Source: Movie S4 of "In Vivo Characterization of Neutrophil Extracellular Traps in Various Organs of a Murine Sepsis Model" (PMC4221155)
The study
The authors use multiphoton microscopy in living, anaesthetised mice to look for neutrophil extracellular traps (NETs: extracellular DNA with histones and neutrophil elastase) in several organs after lipopolysaccharide (LPS, 20 mg/kg, intraperitoneal), and to examine how they relate to platelets, leukocytes and vessel walls.

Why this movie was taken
It is part of the liver imaging. The left lateral lobe of a CAG-EGFP transgenic mouse was exteriorised and stabilised, and hepatic sinusoids were filmed about 24 h after LPS. Green is EGFP; the paper identifies large round green cells as leukocytes and smaller green ones as platelets. Red is an intravenously given NET label: SYTOX Orange (cell-impermeable DNA dye), or Alexa Fluor 594 anti-histone or anti-neutrophil elastase antibody; which one was used here is not stated. SYTOX Orange can also stain nuclei of non-viable cells. Single merged two-colour panel. Scale bar 20 µm; no clock is printed and the frame interval is not given.

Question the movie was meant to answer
What red-labelled material, if any, is present in the sinusoids, what form does it take, and how does it behave relative to the green cells?

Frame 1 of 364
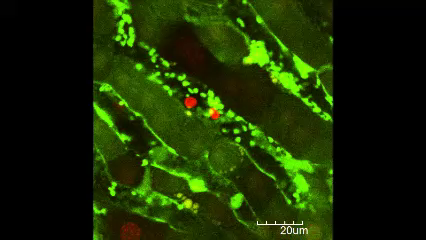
Hepatic sinusoids are narrow capillaries that carry blood between plates of hepatocytes, lined by thin, fenestrated endothelium and patrolled by Kupffer cells. Normally, platelets and leukocytes pass through them with little lasting adhesion. After LPS, activated endothelium and Kupffer cells are known to retain both, and neutrophils may release NETs. The experiment asks whether extracellular DNA or NET protein is present here and whether it is anchored, drifting or bound to cells.

About 24 h into endotoxaemia, these sinusoids are heavily populated by blood cells. EGFP-positive bodies of platelet size, about 2–3 µm, line the walls of the central sinusoid singly and in clusters, and larger EGFP-rich masses, probably leukocytes with platelets or Kupffer cells, partly fill neighbouring channels. One still frame cannot show which are adherent.

The NET label marks two compact bodies, roughly 4–6 µm across, in the central sinusoid, one touching a platelet cluster. No strands or sheets are visible, so condensed nuclei of dying cells are as plausible as NET fragments. A faint, mottled, nucleus-sized signal in an EGFP-poor hepatocyte hints at a DNA dye and a leaky cell, though that is a guess. Small granules bright in both channels are probably autofluorescent or phagocytosed material.

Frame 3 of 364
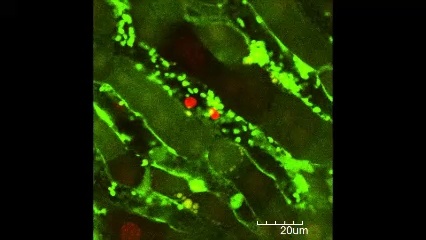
The retained blood cells and both NET-labelled bodies hold their places from one image to the next, a first hint that this material is lodged rather than carried through. Nearly every platelet-sized body along the central sinusoid keeps its position and neighbours, and the second NET-labelled body still touches the same platelet cluster. The frame interval is not printed here, but other movies of this study that carry a clock play in real time at 0.25 s per image. If this one does too, the comparison spans only about a quarter of a second. That is enough for a freely flowing platelet to leave its place, so these are probably adherent, or sit where flow has nearly stopped; one step cannot separate the two.

Retention is not completely rigid: in the neighbouring sinusoid, a few platelet-sized bodies at the far end of the wall-lining row shift slightly or change outline, while the large EGFP-rich masses upstream in that row stay put. Loosely tethered platelets being nudged by residual flow would do this, though a small focus shift could too.

The NET-labelled bodies remain compact, with no strand streaming from them, so dying-cell nuclei and NET fragments both remain possible.

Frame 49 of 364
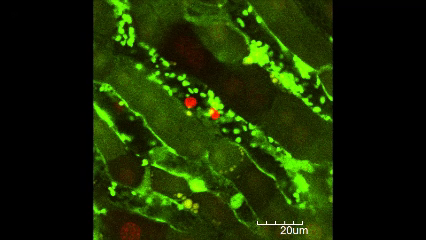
The neighbouring sinusoid still exchanges blood cells while its wall-lining row stays put, so retention there is better explained by adhesion than by stopped flow. By the current frame, platelet-sized bodies occupy two previously clear parts of that lumen: near the far end of the row, and upstream beside the wall. They are probably platelets in transit or newly tethered; their arrival is too recent to say which. The large EGFP-rich mass keeps its place, but its upstream edge becomes more lobed, as if platelets were joining or shifting on its surface; a leukocyte or Kupffer cell changing shape would look similar.

The central sinusoid is far quieter, with only slight rearrangement downstream, so slow flow remains possible there. Both NET-labelled bodies stay lodged and compact, the second still against its platelets, with no strand drawn out. That persistence shows stable retention but does not distinguish a dead cell's nucleus from a NET fragment.

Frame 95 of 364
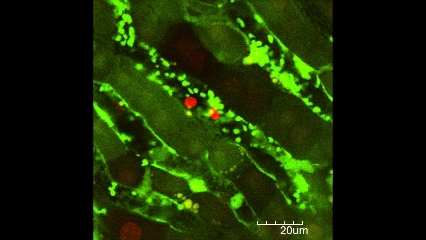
The neighbouring sinusoid keeps a stable wall-bound population while other platelets sweep past it. The platelet-sized body near the far end of the row is caught in one image only, as are others that follow in the same stretch, and several that crowd the upstream lumen midway through the interval have gone by the next image. A body caught once cannot be called tethered, so most of this is best read as transit.

Beside the large EGFP-rich mass, a platelet-sized body appears late in the interval, and bodies then occupy positions progressively farther along its lumen-facing side, by about 6 µm and then 2 µm, ending as a short chain bridging toward the next mass. A platelet creeping along the aggregate and catching on its neighbours would explain this, though successive platelets stopping there would look alike. Activated platelets or fibrin probably make this surface sticky. The order fits the flow direction assumed earlier but does not prove it.

In the central sinusoid, the platelets and both NET-labelled bodies hardly change, and no platelet is seen to pass. The passing platelets next door show no detectable NET label, so this traffic is not visibly carrying labelled fragments.

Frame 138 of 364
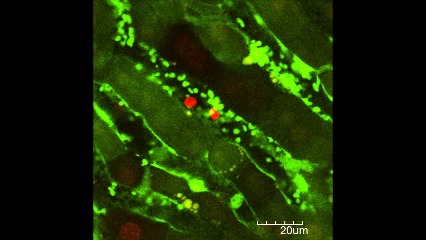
The platelet aggregates in the neighbouring sinusoid remodel at their lumen-facing edge while their cores hold. The short chain soon breaks up, so it was a loose contact rather than a stable bridge. Some platelet-sized bodies nevertheless persist: a small one in the gap between the masses, and others beside the second mass, where they settle into a lobed cluster. Weak early tethers that either break under flow or strengthen through integrin–fibrinogen bonds would probably give this mixed outcome. Elsewhere in this lumen other bodies appear and vanish, and one now sits against the strand on the opposite wall, too recently to call adherent. In the sinusoid beyond, a dim, blurred EGFP-positive body about 5–7 µm across is present in one image only, probably a leukocyte or a group of platelets passing out of focus.

In the central sinusoid, a platelet-sized body emerges at the lumen-facing edge of the downstream platelet clump and then lies about 4–5 µm farther into the clear lumen. A loosely attached platelet swinging out from the clump fits best; a free one would probably have been carried off.

Both NET-labelled bodies remain lodged and compact, without visible growth, strands or shed fragments. The second keeps its platelet neighbours, but the turnover occurs mainly in the other sinusoid, so these bodies are not visibly recruiting platelets.

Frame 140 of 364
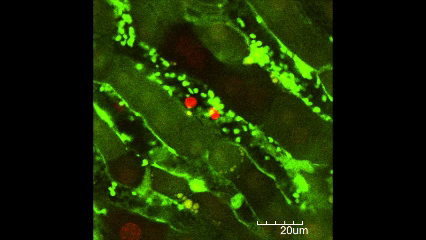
Platelets keep appearing briefly along the lumen-facing surfaces of the neighbouring sinusoid while its wall-bound cores hold. The platelet-sized body resting against the opposite wall's strand has mostly gone, leaving a slimmer profile, and a similar body now lies about 6–7 µm farther along the same wall. One platelet slipping downstream would explain this, but one leaving as another arrives is equally possible because the path is not resolved. Another platelet-sized body now sits at the upstream tip of the large EGFP-rich mass, perhaps newly captured. Small bumps also replace the smooth strand leading to the opposite wall's mass, through platelet attachment or a slight focus shift.

In the central sinusoid, the body that had swung out from the downstream clump has moved about 1 µm back toward it and looks smaller and dimmer. Moving back rather than onward suggests a tether in nearly still blood, though tumbling or a small depth change would also alter its appearance. Both NET-labelled bodies are unchanged, lodged and without strands, even as nearby platelet contacts turn over.

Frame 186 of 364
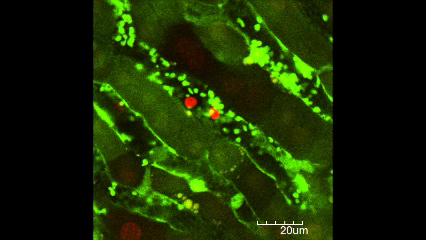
Platelets keep arriving and leaving in the neighbouring sinusoid, with almost no net growth of its aggregates. The platelet at the tip of the large EGFP-rich mass and the one farther along the opposite wall are both gone in the next image, so they may only have been passing. Rounded bodies then stay at the upstream end of the opposite wall's mass through several images, a brief but real retention, while another is caught once in the lumen beside it. As these go, a chain of bodies briefly bridges the lumen from the second mass to the opposite wall and has broken up by the current frame, as new bodies appear upstream and downstream. Weak bonds giving way to flow probably explain this; in other liver work, platelets make "touch-and-go" contacts with Kupffer cells through GPIb and von Willebrand factor (PMC8976409). Stripped of those bodies, the opposite mass tapers into the wall strand, favouring a Kupffer or endothelial cell body over a platelet clump.

The central sinusoid's displaced body has not been lost: it moves back about 4 µm to the edge of the downstream clump and stays there, dimmer, so it was tethered and not carried by flow. Both NET-labelled bodies remain lodged and compact, and the second's platelet neighbours persist, so contacts there are far more stable than those across the way.

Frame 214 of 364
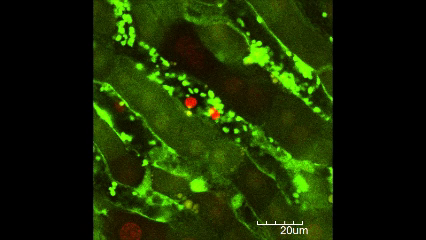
Platelets in the neighbouring sinusoid keep exchanging, and the busiest contacts move downstream. The rounded body in the upstream lumen is gone in the next image, when another is caught once in the gap between the two masses and the opposite wall; neither stays long enough to be called tethered. Scattered bodies farther along, seen through several images, give way to a short, lobed chain reaching from the second mass toward the opposite wall's strand. Platelets slowed where the lumen narrows probably catch on one another there, although the earlier chain broke up, so this one may also be weak. Another body now sits on the strand just upstream of the opposite mass.

The imaging plane shifts slightly at the end, through tissue movement or refocusing, so the altered hepatocyte and lining outlines are not remodelling. One hepatocyte nucleus now shows sharper mottled label, strengthening the case for nuclear staining of leaky cells, by a DNA dye or anti-histone antibody.

Both NET-labelled bodies stay lodged, without strands. The second looks slightly more lobed, within what the depth change could produce.

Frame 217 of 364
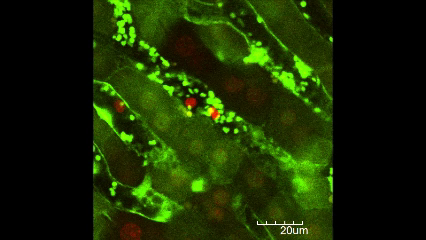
The cells probably did not rearrange much here: between this image and the one before it the optical plane moves in depth, changing the whole field at once. The altered sinusoidal linings, the reshaped vacuolated cell and the lost granules are therefore a different slice, and the apparent thinning of the lobed platelet chain cannot be read as release. Most platelets along the central sinusoid remain in place, so their adhesion site spans both depths.

The new slice shows faint label in more hepatocyte nuclei, including side-by-side pairs typical of binucleate hepatocytes. Such widespread staining weakens my earlier idea that only an occasional leaky cell is marked. Low-level entry of a DNA dye fits better than an antibody, though background signal could contribute.

A third NET-labelled body, about 4–5 µm across and dim before, sharpens in the sinusoid on the other side. It is oval and lies against the wall, so the nucleus of a damaged lining cell is as plausible as material lodged from the blood. The first body appears smaller and the second more clearly lobed. Compact, nucleus-sized forms without strands favour dying-cell nuclei, but do not exclude NET fragments.

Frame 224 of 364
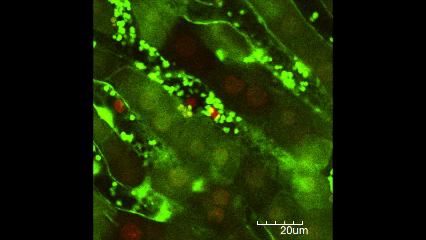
The optical plane moves to another depth, so the changed outlines in the sinusoids cannot be read as cells rearranging. Only one new image has arrived, and it gives no separate measure of flow.

In the new slice, the first NET-labelled body is dimmer and smaller, while the second and third remain compact. The first is therefore bounded in depth, with no strand leading from it, which fits a condensed nucleus or globular fragment better than a spread net. Paired round hepatocyte nuclei sharpen nearby, supporting low-level nuclear staining, probably by a DNA dye.

The large EGFP-rich mass has lobed, platelet-sized edges here, and the opposite mass breaks into rounded units, so my Kupffer or endothelial reading of the latter needs attached platelets too. Beside the first body, a cluster of granules bright in both channels, probably lysosomal or phagocytosed material, comes into view.

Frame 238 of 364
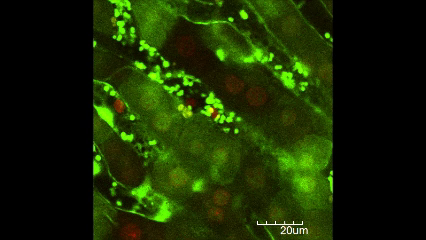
The optical plane moves a little farther from where it began, but less than in the previous two steps, so cell exchange and depth both contribute to what changes in the vessels.

The new slice extends the three-dimensional picture. The first NET-labelled body fades further and the second shows a smaller label profile, still wedged among its platelets, while the third stays compact. None continues into a strand or sheet, which again suits condensed nuclei or globular fragments, though fine NET threads could fall below detection. Hepatocyte nuclei stay faintly labelled, and a rounded hepatocyte outline sharpens.

Platelets in the central sinusoid largely keep their places, consistent with lodged clusters several micrometres deep. In the neighbouring sinusoid, a small hooked group appears at the large mass's downstream tip, and a large two-lobed EGFP-positive body, about 5 µm across and probably two platelets together, lies in the upstream lumen. In the next sinusoid over, a rounded body now lies against the wall where none was before. Platelets still being delivered would explain these additions, although depth alone could contribute.

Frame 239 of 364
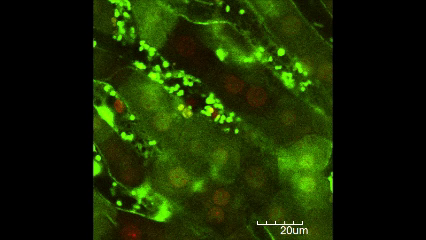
Platelets still exchange through the neighbouring sinusoid while the central clusters stay lodged, so blood kept moving while the plane was changing. The optical step is small: paired hepatocyte nuclei and almost every central platelet keep their outlines, yet the neighbouring lumen's contents differ. A smooth, round body about 3–4 µm across now lies in the lumen beside the large EGFP-rich mass, two separate bodies replace the large one upstream, and the hooked group at the mass's tip has lost most of its hook. Passing or weakly tethered platelets best explain this selective change, which tips my last note's uncertainty toward real exchange, though depth still contributes. The round body could be a large platelet or the edge of a leukocyte.

The second mass holds its shape, so firm and loose contacts coexist within micrometres. The NET-labelled bodies remain compact and in place; none extends a strand or visibly catches a passing platelet.

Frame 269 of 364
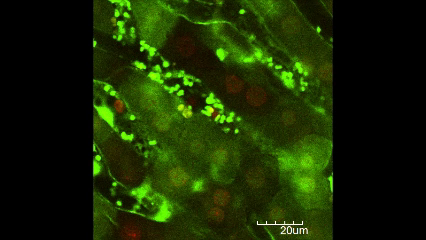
Platelets keep coming and going in the neighbouring sinusoid at nearly constant depth: hepatocyte nuclei and central clusters keep their outlines while that lumen's contents change. This strengthens the case for real exchange over depth change. A platelet-sized body in the upstream lumen keeps its place through the whole interval, so at this depth too some platelets are held while others pass.

The round body beside the large EGFP-rich mass is gone in the next image, so it was not firmly adherent. As it goes, a body appears just downstream of the second mass, and the opposite mass gains a platelet-sized lobe. Both are later lost, while small bodies remain in the gap between the masses. Transit and weak tethers yielding to flow probably explain this, but no single platelet can be traced. A body also appears in the next sinusoid over, then lies about 9 µm farther along it, suggesting flow there too.

The NET-labelled bodies stay lodged and compact, without strands or obvious platelet recruitment.

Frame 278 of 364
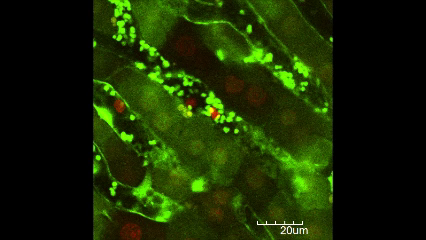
Lodged NET-labelled material comes back into view as the optical plane returns toward an earlier depth. The first body, which had nearly faded out, and the second, among its platelets, both strengthen in place. Sinusoidal linings sharpen and several hepatocyte nuclei dim at the same time, so refocusing explains this better than fresh DNA release. Their return as compact, nucleus-sized forms shows that the earlier fading was not clearance. It still fits dying-cell nuclei or globular NET fragments, with no strand resolved.

Platelets probably keep exchanging in the neighbouring sinusoid. A rounded body first lies just upstream of the large EGFP-rich mass; in the next distinct image it is gone, another lies farther upstream, and a body about 3–4 µm across abuts the mass's downstream side. The first may have slid along and caught there, but separate platelets or the depth change could look alike. The central clusters keep their places, so stable retention persists beside brief contacts.

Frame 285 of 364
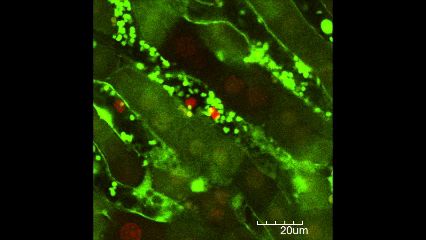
A leukocyte-sized cell now occupies the sinusoid beyond the neighbouring one, where the lumen was dark. It is smooth, rounded, strongly EGFP-positive, about 5–6 µm across and without NET label, which suits an intact blood leukocyte better than one releasing DNA. A single image cannot tell whether it is passing, rolling or arrested, and entry from another depth is possible.

Platelets in the neighbouring sinusoid probably keep turning over. The body farther upstream is gone, several small ones fringe the large mass's upstream edge, and a row extends from its downstream side toward the second mass, resembling the earlier loose chain. Depth contributes: sinusoidal linings sharpen and hepatocyte nuclei dim in the same step, as the plane moves back toward where it began.

The first NET-labelled body strengthens again in place, rounded and about 5 µm across, while the second stays wedged among its platelets. This supports refocusing onto lodged, compact material, with no strand resolved.

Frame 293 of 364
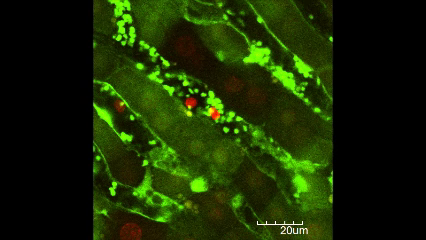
The leukocyte-sized cell did not stay in the sinusoid beyond the neighbouring one. It is absent from the current image, while a small EGFP-positive body beside its former site remains, and a platelet-sized body now lies elsewhere in that lumen. This favours a passing or briefly slowed leukocyte over a firmly arrested one, although a small focus change accompanies the step. Because it was caught in one image only, its speed is unknown.

Platelet contacts also rearrange in the neighbouring sinusoid. The row between its two masses is reduced to a dim link, while the large mass bulges on its downstream, lumen-facing side and the second mass fills out at its upstream end. Platelets were probably lost from the weak bridge, or drawn into either mass. New small bodies appear upstream, and the one at the far end of the row has largely gone.

The NET-labelled bodies stay lodged and compact beside stable central platelets, without strands. The departing leukocyte leaves no visible label behind.

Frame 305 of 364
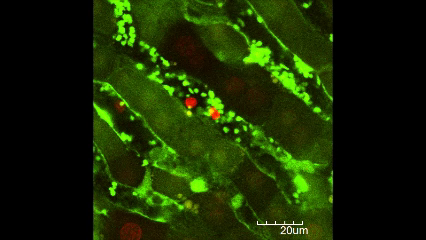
The gap between the neighbouring sinusoid's two masses is again catching platelets: the dim link there gives way to several small bodies, at least one drawn out to about 4–5 µm long but only 1 µm or so wide. Tethered platelets stretched by flow, or discoid platelets seen edge-on, would look like this, though a platelet moving during the scan could smear the same way. The second mass loses its filled upstream outline, while platelets form a denser clump along the wall at its downstream end and the looser group beside it fades. Bodies newly lie against the wall upstream of the large mass, which itself holds its shape, as does the opposite mass.

All this comes in one step between near-identical images, with slightly sharper linings, so depth contributes and the order is unresolved. Central platelets and the NET-labelled bodies stay lodged; the first's slight gain and the third's slight dimming fit refocusing, and no strand reaches the remodelling aggregates.

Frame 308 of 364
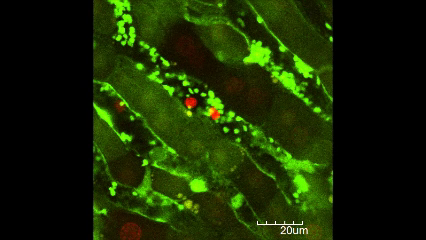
Weakly held platelets again turn over in the neighbouring sinusoid while its aggregate cores stay fixed. The drawn-out body in the gap between the masses is gone, leaving the rounder ones beside it, so it was a short-lived tether or a platelet caught in motion. The dense clump downstream of the second mass thins into separate platelets along the wall, and the two bodies upstream of the large mass have left.

One rounded platelet-sized body now sits on the opposite wall's strand just upstream of its mass, close to where others stopped earlier. That wall may be a recurrent capture site, perhaps because its endothelium is sticky or flow is slowed there. In the next sinusoid over, one body disappears and an elongated one appears farther along, consistent with flow.

These changes arrive in a single step with only slight refocusing, so their order is unknown. Central platelets and NET-labelled bodies remain lodged, compact and strand-free, apparently uninvolved in this turnover.

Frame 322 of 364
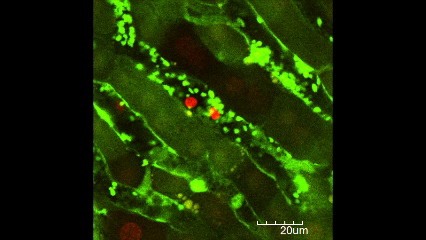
Platelets keep catching briefly in the neighbouring sinusoid without adding to its aggregate cores. The rounded body on the opposite wall's strand has left, exposing a slight thickening of the lining, so that site again held a platelet only briefly. A smooth oval body, about 4 by 2 µm, now lies in the lumen a few micrometres downstream of the opposite mass. It could be the released platelet, but the two sites are about 20 µm apart and no path links them, so a separate arrival is as likely. Small lobes in the gap between the masses also rearrange.

In the next sinusoid over, the elongated body is replaced by one farther upstream, so this is probably another platelet rather than continued travel.

All this arrives in one step with slight refocusing, as hepatocyte nuclei dim. The third NET-labelled body fades with them, while the first and second stay compact, strand-free and beside the same central platelets.

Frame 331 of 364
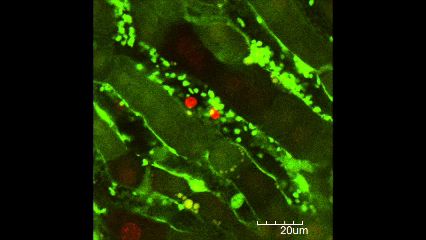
Platelet turnover continues in the neighbouring sinusoid while its aggregate cores hold. The oval body downstream of the opposite mass has gone, so it was in transit or briefly tethered. Upstream of the large mass, a curved platelet-sized body about 4 µm long comes back into sharp focus. It has the shape and position of one seen there from the first frame until the plane moved away, so this is a firmly held platelet amid the traffic, not a new arrival. A small, faint body in the lumen opposite the gap likewise reappears at a site occupied earlier. The second mass and the wall clump downstream change outline modestly, through platelet rearrangement or the late focus change.

That refocusing also makes a rounded EGFP-rich body in a sinusoid on the other side of the central one taper into thin processes along the wall. It therefore looks more like a Kupffer or endothelial cell body than a free leukocyte. Granules bright in both channels sharpen along a hepatocyte's border, probably lysosomes or lipofuscin.

The first two NET-labelled bodies remain lodged; the second shows a smaller profile beside EGFP-positive material. Neither has a strand, and nearby platelets stay put. Downstream in the central sinusoid, a platelet brightens in the lumen beside the clump, close to where one had swung out and returned.

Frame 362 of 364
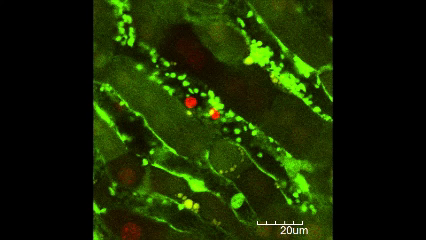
Platelets end the movie as they have behaved throughout, exchanging at exposed surfaces of the neighbouring sinusoid while its aggregate cores hold. The curved 4 µm body upstream of the large mass stays at the site it held from the start, so it is firmly held even though platelets pass around it. Another appears at the upstream end of that lumen and is then seen, if it is the same platelet, about 8 µm closer to the mass. By the current frame, a new lobe juts into the lumen from the second mass and small bodies bead the lining above the large one, through capture or slight refocusing. In the next sinusoid over, a body lies farther along, then is gone, again consistent with flow.

The first two NET-labelled bodies stay lodged and compact beside the same central platelets, with no strand, shedding or obvious platelet recruitment. Downstream of them a platelet stays beside the clump's edge without being carried off, so the central sinusoid still shows no through-traffic and its flow may be very slow or stopped. The label here therefore occurs as stationary, nucleus-sized bodies, better explained by dying-cell nuclei than by spread NETs, although globular NET fragments or undetectably fine threads remain possible.

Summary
Sinusoids carry blood past hepatocytes. About 24 h after LPS, these sinusoids held many EGFP-positive platelet-sized bodies. No interval is printed. Each image is held for about 7.6 file frames, exactly as in the study's clocked movies, which play in real time at 0.25 s per image. If this one does too, it lasts only about 12 s.

In the central sinusoid, most platelets and two NET-labelled bodies kept their places from frame 1 to 362. No platelet was seen to pass them. One platelet downstream swung out 4–5 µm from its clump and returned (frames 125–156). In the neighbouring sinusoid, the cores of EGFP-rich aggregates and a few single platelets also held, while others came and went. Most were caught in one image only, so they were probably passing; some stayed for several images, and loose chains formed and broke (frames 95, 179, 209). Successive positions there were biased along the vessel by about 9–16 µm per image, which supports the assumed flow direction. There was little net growth.

Between about frames 209 and 300 the optical plane moved through other depths and back. Fading and return of the labelled bodies in this period therefore reflect focus, not clearance or new release. A leukocyte-sized cell appeared at frame 285 and was gone by 293. Platelet exchange continued to the end. Individual paths were not resolved.

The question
Partly answered. Label-positive material is present as two compact bodies, about 4–6 µm across, stationary in the central sinusoid (frames 1, 140 and 362), and a third against the wall of another sinusoid, clearest around frames 217–285. The second stays against platelets; the first is close to them but largely separate. No strand, sheet, shedding or obvious platelet recruitment was seen, and passing platelets carried no detectable label. At frame 239 the first body nearly fades out, showing that it is bounded in depth. The authors call compact label in a companion liver movie anchored, spot-like NETs. This movie alone does not establish that: dying-cell nuclei fit at least as well, and undetectably fine threads remain possible. Nor does it show anchoring against flow, because no traffic is visible where the bodies sit.

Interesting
First, adjacent sinusoids differ: contents are almost frozen in the central one, while platelets stream through its neighbour. The central one may be blocked or nearly without flow, so its contacts need not be stronger. Endothelial activation or fibrin could also differ. The contrast is clear, its cause unknown. Tracer-based flow measurement would come first, then fibrin and von Willebrand factor labelling and GPIb or integrin blockade. In other work, liver NETs are anchored partly through von Willebrand factor (PMC4389265).

Second, the first labelled body has little EGFP of its own. A dead cell that lost cytosolic EGFP through a ruptured membrane would look like this, as would a free DNA or histone fragment. I am moderately sure of the observation, less of its meaning. Co-imaging a DNA dye, histone, elastase and a neutrophil membrane marker, with DNase treatment, would help.

Third, several hepatocyte nuclei, including adjacent pairs, carry faint label (frames 239 and 293). In EGFP-poor hepatocytes the label rises about 1.7-fold over the cytoplasm while EGFP barely changes, so EGFP bleed-through does not explain it there; in EGFP-bright cells it could. In another liver infection study, some hepatocytes and Kupffer cells took up an impermeable DNA dye without histone or elastase label (PMC4389265), which fits leaky cells here. Confidence is moderate. Unlabelled and saline-treated controls, a second impermeable dye and later viability staining would test this.

